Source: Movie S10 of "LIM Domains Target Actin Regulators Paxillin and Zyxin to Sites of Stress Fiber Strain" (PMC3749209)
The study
The authors film living, unperturbed mouse fibroblasts on fibronectin-coated glass by spinning disk confocal microscopy (60x). They study stress fiber strain sites, short regions where an actin stress fiber spontaneously thins and lengthens, and ask how the adaptor proteins paxillin and zyxin, and their parts, behave there.

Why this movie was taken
It tests the N-terminal part of paxillin. Two greyscale strips are stacked and labelled: top, full-length paxillin; bottom, PaxNT, a truncated paxillin with its LIM domains deleted. Both are fluorescently tagged; brighter means more of that protein. The strips appear to show the same small region in the two channels. The tags and cell genotype are not stated for this movie; the companion LIM-only experiment used paxillin-null fibroblasts with paxillin-GFP and an mApple-tagged truncation. There is no actin channel. Frames are 10 s apart; the printed clock (min:s) runs from 00:00 to 08:20. No scale bar is visible.

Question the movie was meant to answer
How does the distribution of PaxNT over time compare with that of full-length paxillin at a stress fiber strain site?

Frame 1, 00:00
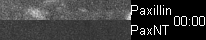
A fibroblast on fibronectin pulls on its substrate through stress fibers, contractile bundles of actin and myosin II anchored at their ends by integrin adhesions. From other work, a weakened stretch of fiber can suddenly thin and lengthen under this tension, and adaptors such as zyxin and paxillin then gather there; zyxin helps bring in actin-repair factors. Paxillin has two working halves: N-terminal LD motifs, which bind signalling and adhesion partners such as FAK and vinculin, and four C-terminal LIM domains, which largely direct it to focal adhesions. PaxNT keeps the first half and lacks the second, so the movie asks whether the N-terminal half can find a strain site without LIM domains, with full-length paxillin in the same region marking where and when one forms.

At this moment full-length paxillin is concentrated in one diffuse patch, a smaller faint spot and a bright structure cut off at the region's edge, above a grainy, probably cytosolic, background. These are probably adhesions, though without an actin channel I cannot exclude paxillin already on a fiber. No strain site can be identified from one frame. PaxNT is dim, and no enrichment at the paxillin patch can be made out in this single frame, consistent with a mostly soluble protein, although low expression, noise or display scaling could hide weak binding.

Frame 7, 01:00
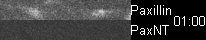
Full-length paxillin has abruptly gathered at a new place, probably a stress fiber that has just begun to strain. This stretch held little more than grainy background through 00:40, with at most a faint hint at 00:50, yet by 01:00 it carries a bright patch, slightly elongated and flanked by weaker signal. A rise within about one 10 s frame suits soluble paxillin binding sites that suddenly became available, perhaps on actin or its partners as the fiber yields; new adhesions usually build over a minute or more. Without an actin channel, the thinning itself is inferred.

In the same 10 s the structure at the region's edge loses roughly a third of its paxillin above background, and the older large patch dims slightly. If these are adhesions loaded by the same fiber, its yielding would lower the pull on them; in other cells, adhesions shrink when myosin tension is reduced (PMC12386929). That link is a guess, because a small focus shift could dim both and bring a fiber into view. The small faint spot fades by about 00:40, so it is not the source of the new patch.

PaxNT stays dim beneath the new patch, with no matching spot. This first comparison suggests that the N-terminal half does not follow paxillin there, though weak binding could be hidden by its low signal.

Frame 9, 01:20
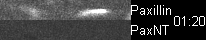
Paxillin is loading rapidly onto the suspected strain site, and the loaded zone is lengthening along what looks like a single fiber. By 01:10 the patch is much brighter and its core already reaches display white, so further accumulation there can no longer be judged; by 01:20 it forms a narrow band. The band grows mainly toward the older paxillin patch, its other end advancing much less. Either the yielding segment is being pulled longer, or neighbouring stretches are exposing new binding sites; without actin or fixed marks on the fiber I cannot separate these. A band that keeps growing from one end supports a strain site over a focus shift, which would not lengthen a structure step by step.

The older patch and the edge structure stay at the slightly lower levels reached at 01:00. They lose far less than the band gains, so paxillin probably comes mostly from the soluble pool.

PaxNT forms no band. A shallow, broad PaxNT deficit that surrounded this stretch before 01:00 has filled by 01:20, but beside the line about as much as on it, which suggests soluble protein spreading back into the area, not binding. Against so strong a paxillin signal, this is better evidence that the N-terminal half alone is not efficiently recruited, though its weak signal still limits detection.

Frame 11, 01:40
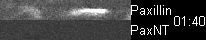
The suspected strain site keeps lengthening from one end, and full-length paxillin fills in behind the moving end. At 01:30 and again at 01:40, the faint leading edge nearer the older patch advances and the stretch just behind it reaches display white, while the opposite end hardly moves. One boundary is therefore probably held by stiffer or anchored fiber while the other is pulled along or recruits fresh fiber. The graded leading end suggests that binding sites there were exposed most recently.

The older patch is not pushed away as the band approaches. If both lie on one fiber, which I cannot tell, the fiber between them may be shortening by contraction, as other work reports beside strain sites, or recruitment may be spreading into it. The patch looks somewhat fainter, too slightly to show that it supplies the band.

PaxNT stays even beneath both old and new parts of the band, so longer exposure has not revealed slow recruitment.

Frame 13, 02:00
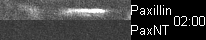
The suspected strain site is still extending toward the older patch, but paxillin is now spread along it more thinly. The leading end advances by a similar step at 01:50 and 02:00, with the brighter core following behind it, while the opposite end stays nearly fixed. By 02:00 the core is longer but narrower, and its newest part is uneven. This would fit a fiber that thins as it is pulled out, so that bound paxillin is stretched over more length faster than new protein loads. Some paxillin leaving, or a slight focus change, could look the same. Fainter signal alongside the band may be a neighbouring fiber or splayed filaments.

The older patch's brightest part now seems to shift slightly away from the advancing end. That hints that both may be carried along one fiber, though its diffuse, changing shape makes this tentative.

PaxNT remains even along the whole lengthened band, including its newest stretch, so neither fresh nor older binding sites visibly hold the N-terminal half.

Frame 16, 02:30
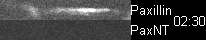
The suspected strain site still lengthens toward the older patch, while its dense paxillin core shrinks and begins to break up. The leading end keeps creeping forward, but it stays dim and by 02:30 looks uneven, perhaps split into thin strands. The opposite end of the bright band remains about where it was. Only a faint tail of paxillin spreads beyond it from about 02:10, so a little more fiber there may be exposing binding sites.

The display-white core draws back from that end, slightly through 02:20 and clearly by 02:30. It leaves behind a narrower, dimmer stretch that still carries paxillin out to the old boundary. This stretch was loaded earlier, so it is a part of the band losing density, not newly recruited fiber. Dilution along a lengthening fiber would explain this, especially if bound paxillin is carried toward the older patch, but net unbinding may also contribute.

The older patch shows no sustained movement away, so my hint that both are carried along one fiber is weakened.

PaxNT remains even under the core, the dimmed stretch and the extending end; none of them holds visible N-terminal fragment.

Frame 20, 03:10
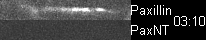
The suspected strain site is splitting into two paxillin-rich segments, and both drift toward the older patch. The narrow stretch left behind the core at 02:30 becomes a compact second patch, and the dimmer gap between it and the main core slowly widens through 03:10. Their bound paxillin works as a rough pair of marks. The shared drift suggests that the fiber is being carried along, probably by contraction beyond the leading end, while the widening gap suggests continued stretching between them. Uneven loading and unbinding could mimic either.

The faint leading end nearly meets the older patch by 03:00, then stalls. The patch fades somewhat without being pushed away, and its side facing the site is trimmed back, so the fiber between may be shortening or the two may simply overlap. The bright far end of the site now draws inward with the rest, leaving only a faint tail.

PaxNT stays even beneath both segments and the gap, so this rearrangement exposes no visible binding for the N-terminal half.

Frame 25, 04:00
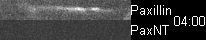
The suspected strain site seems to have passed from stretching to relaxing: paxillin is leaving faster than it loads, and the segment no longer visibly lengthens. Both paxillin-rich segments lose intensity from about 03:20, the display-white core shrinks to small spots, and by 04:00 the line carries roughly 30% less paxillin than at 03:10. Earlier dimming could be dilution along a lengthening fiber, but now the distance between segments stays constant, so net unbinding is more likely, probably as binding sites close or the fiber is repaired. The cytosolic background is steady and the edge structure, dimmer since the site formed, recovers slightly, so bleaching or a general focus shift is unlikely to explain the loss.

Both segments still drift together toward the older patch, whose remaining spot hardly moves. The fiber between is therefore probably shortening, as contraction beside the site would do. The dim stretch there now runs almost continuously into the patch, favouring a shared fiber, though overlap remains possible.

PaxNT stays even throughout, so paxillin's decline is not accompanied by late binding of the N-terminal half.

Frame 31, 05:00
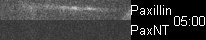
Paxillin continues to leave the suspected strain site, with no sign of renewed stretching. Both segments dim gradually from 04:00 to 05:00, and the near-white spots of the main core give way to a faint, grainy line. The gap between them stays about constant, so dilution by lengthening is an unlikely cause. Net unbinding fits better, probably because repair or lower tension removes the exposed binding sites, though this movie cannot distinguish these. The cytosolic background and edge structure change much less, arguing against bleaching or focus drift as the main cause.

The segments still creep together toward the older patch. With their spacing kept, this suggests that the former strain site is carried as a unit while fiber beyond its leading end shortens. The older patch becomes more diffuse, so it is a poorer reference now, and probably an adhesion losing paxillin.

PaxNT remains even along the fading line. The N-terminal half shows no visible enrichment during loading, stretching or release.

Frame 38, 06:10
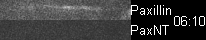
The former strain site keeps losing paxillin, more slowly now, and shows no new stretching. The line holds roughly a quarter less paxillin than at 05:00. It is weak and grainy, and its brightness flickers between frames, so its slightly crisper look at 06:10 need not mean renewed loading. The remaining signal shows that some binding sites are still occupied several minutes after the abrupt recruitment. Rapid loading and slow release would fit sites that open suddenly as the fiber yields and close gradually with repair or falling tension, though the movie shows neither process directly.

The two fading segments can still be followed. They creep on toward the older patch with their spacing unchanged, so the site is probably carried along as a unit while fiber beyond its leading end contracts, without itself shortening or lengthening measurably. The older patch is now barely above the cytosolic background, and the edge structure also looks weaker by 06:10, so I can exclude bleaching or focus drift less firmly than before.

PaxNT remains even along the line, with no delayed enrichment.

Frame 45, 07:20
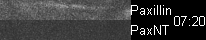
The former strain site goes on releasing paxillin in a slow late phase. Neighbouring frames flicker, but taken over the whole minute the line loses about another fifth of its paxillin between 06:10 and 07:20, so release has slowed without stopping. No stretch reloads or visibly lengthens. Some binding sites therefore probably remain open, or paxillin is retained by partners in the repaired fiber.

Both segments keep creeping toward the older patch's former position at about the same pace as in the preceding minutes, with their spacing about constant. Since 03:10 they have moved by more than the distance between them, so the contraction that probably carries them has long outlasted the stretching phase. The line also tilts a little, so the fiber is probably being shifted sideways as well as pulled along by the surrounding contractile network.

The edge structure is readily visible again from 06:20, so its weakness at 06:10 was probably fluctuation, not sustained bleaching or focus loss.

PaxNT remains even beneath the persistent line, so lasting paxillin occupancy brings no visible N-terminal fragment with it.

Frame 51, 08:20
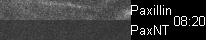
The former strain site ends the movie still slowly losing paxillin and still moving. The line is fainter than at 07:20 but not gone. Its two segments blur in single frames, yet followed together over the last minute they continue toward the older patch's former position at nearly the same pace as before, while the line shifts slightly sideways. Contraction of neighbouring fiber has therefore probably not settled. The edge structure brightens and broadens from about 07:50, probably an adhesion gaining paxillin or moving into view, so general bleaching or focus loss is unlikely to explain the weak line. Beyond the site's far end, the cytosolic background of both paxillin and PaxNT has thinned since about 05:00, probably because the cell is thinner there or drawing back.

PaxNT never forms a line. At this one site, full-length paxillin loads within seconds and lingers for minutes, while the N-terminal half never visibly concentrates. Averaged over many frames, PaxNT does show a very faint excess at the older patch and at the edge structure, but none at the strain site, where paxillin was far brighter. The channel can thus probably detect weak adhesion binding, and bleed-through from paxillin is unlikely, though very weak binding at the site is not excluded. The LIM domains therefore appear necessary for efficient recruitment. In rat fibroblasts, the isolated LIM half does reach damaged fibers, but less and more slowly than whole paxillin, so the N-terminal half may help without being able to act alone (PMC3711034).

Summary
Stress fibers carry the tension by which a fibroblast pulls on its substrate. When a stretch of fiber yields, adaptors such as paxillin are known to gather there. In this cell, soluble paxillin probably bound newly exposed sites on a straining fiber: little was concentrated there through 00:40, but a bright patch was present at 01:00, just as a structure at the region's edge, probably an adhesion, lost about a third of its paxillin. By 01:40 the patch had become a narrow band, growing mainly toward an older, adhesion-like paxillin patch. From 02:00 the paxillin thinned along the band, and by 03:10 it formed two segments drifting together toward that patch, probably carried by contraction of neighbouring fiber. From about 03:20 paxillin declined while the segment spacing held, so net unbinding is likelier than dilution. By 05:00 a faint line remained; it kept drifting and slowly losing paxillin, and some persisted to 08:20, perhaps on a repaired fiber. PaxNT never concentrated along it. Without an actin channel, the thinning, contraction and repair are inferred.

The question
PaxNT does not follow full-length paxillin at this suspected strain site. Paxillin concentrates by 01:00, is intense at 01:40, divides into segments by 03:10 and fades by 05:00; PaxNT shows no matching enrichment in any of these phases or through 08:20. The N-terminal half alone is therefore not visibly recruited, early or late, which suggests that the LIM domains are needed for efficient recruitment. The contrast is clear, and averaging frames reveals a very faint PaxNT excess at the two adhesion-like structures but none at the site, so the dim channel is probably not blind to binding. It still answers the question only partly: this is one site, actin is not shown, and very weak binding remains possible. This movie cannot show whether LIM domains are sufficient; in the study's companion LIM-only movie, the LIM fragment does gather with full-length paxillin, and in rat fibroblasts it reaches damaged fibers less and more slowly than whole paxillin (PMC3711034).

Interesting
1. The paxillin zone grew mainly from one end (01:00–02:00). One boundary may be stiffer, or binding sites may open directionally. The asymmetry is clear, its cause uncertain. Imaging actin with alpha-actinin as a position marker would separate stretching from spreading recruitment.

2. Paxillin divided into two segments (02:30–03:10) that then drifted together at a nearly steady pace, with constant spacing, to the end. The fiber may yield unevenly, then be carried by shortening of neighbouring fiber. I am confident of the drift, less so of its cause. Photobleached marks on labelled actin, with myosin II imaged or locally inhibited, would test this.

3. Paxillin loaded within tens of seconds, but some lingered over seven minutes. Sites may open abruptly and close slowly, or repaired fiber may retain paxillin. The asymmetry in timing is strong, its mechanism a guess. Photobleaching recovery at early and late times would show whether lingering paxillin still exchanges; zyxin-null cells, with paxillin and actin imaged, would show whether impaired repair alters its release.

4. The edge structure lost paxillin in the same 10 s in which the site appeared (01:00). A yielding fiber may unload the adhesion it pulls on. The coincidence is clear but seen once, and a small focus shift could contribute. Traction force imaging with actin and paxillin would show whether local pull falls at that moment.

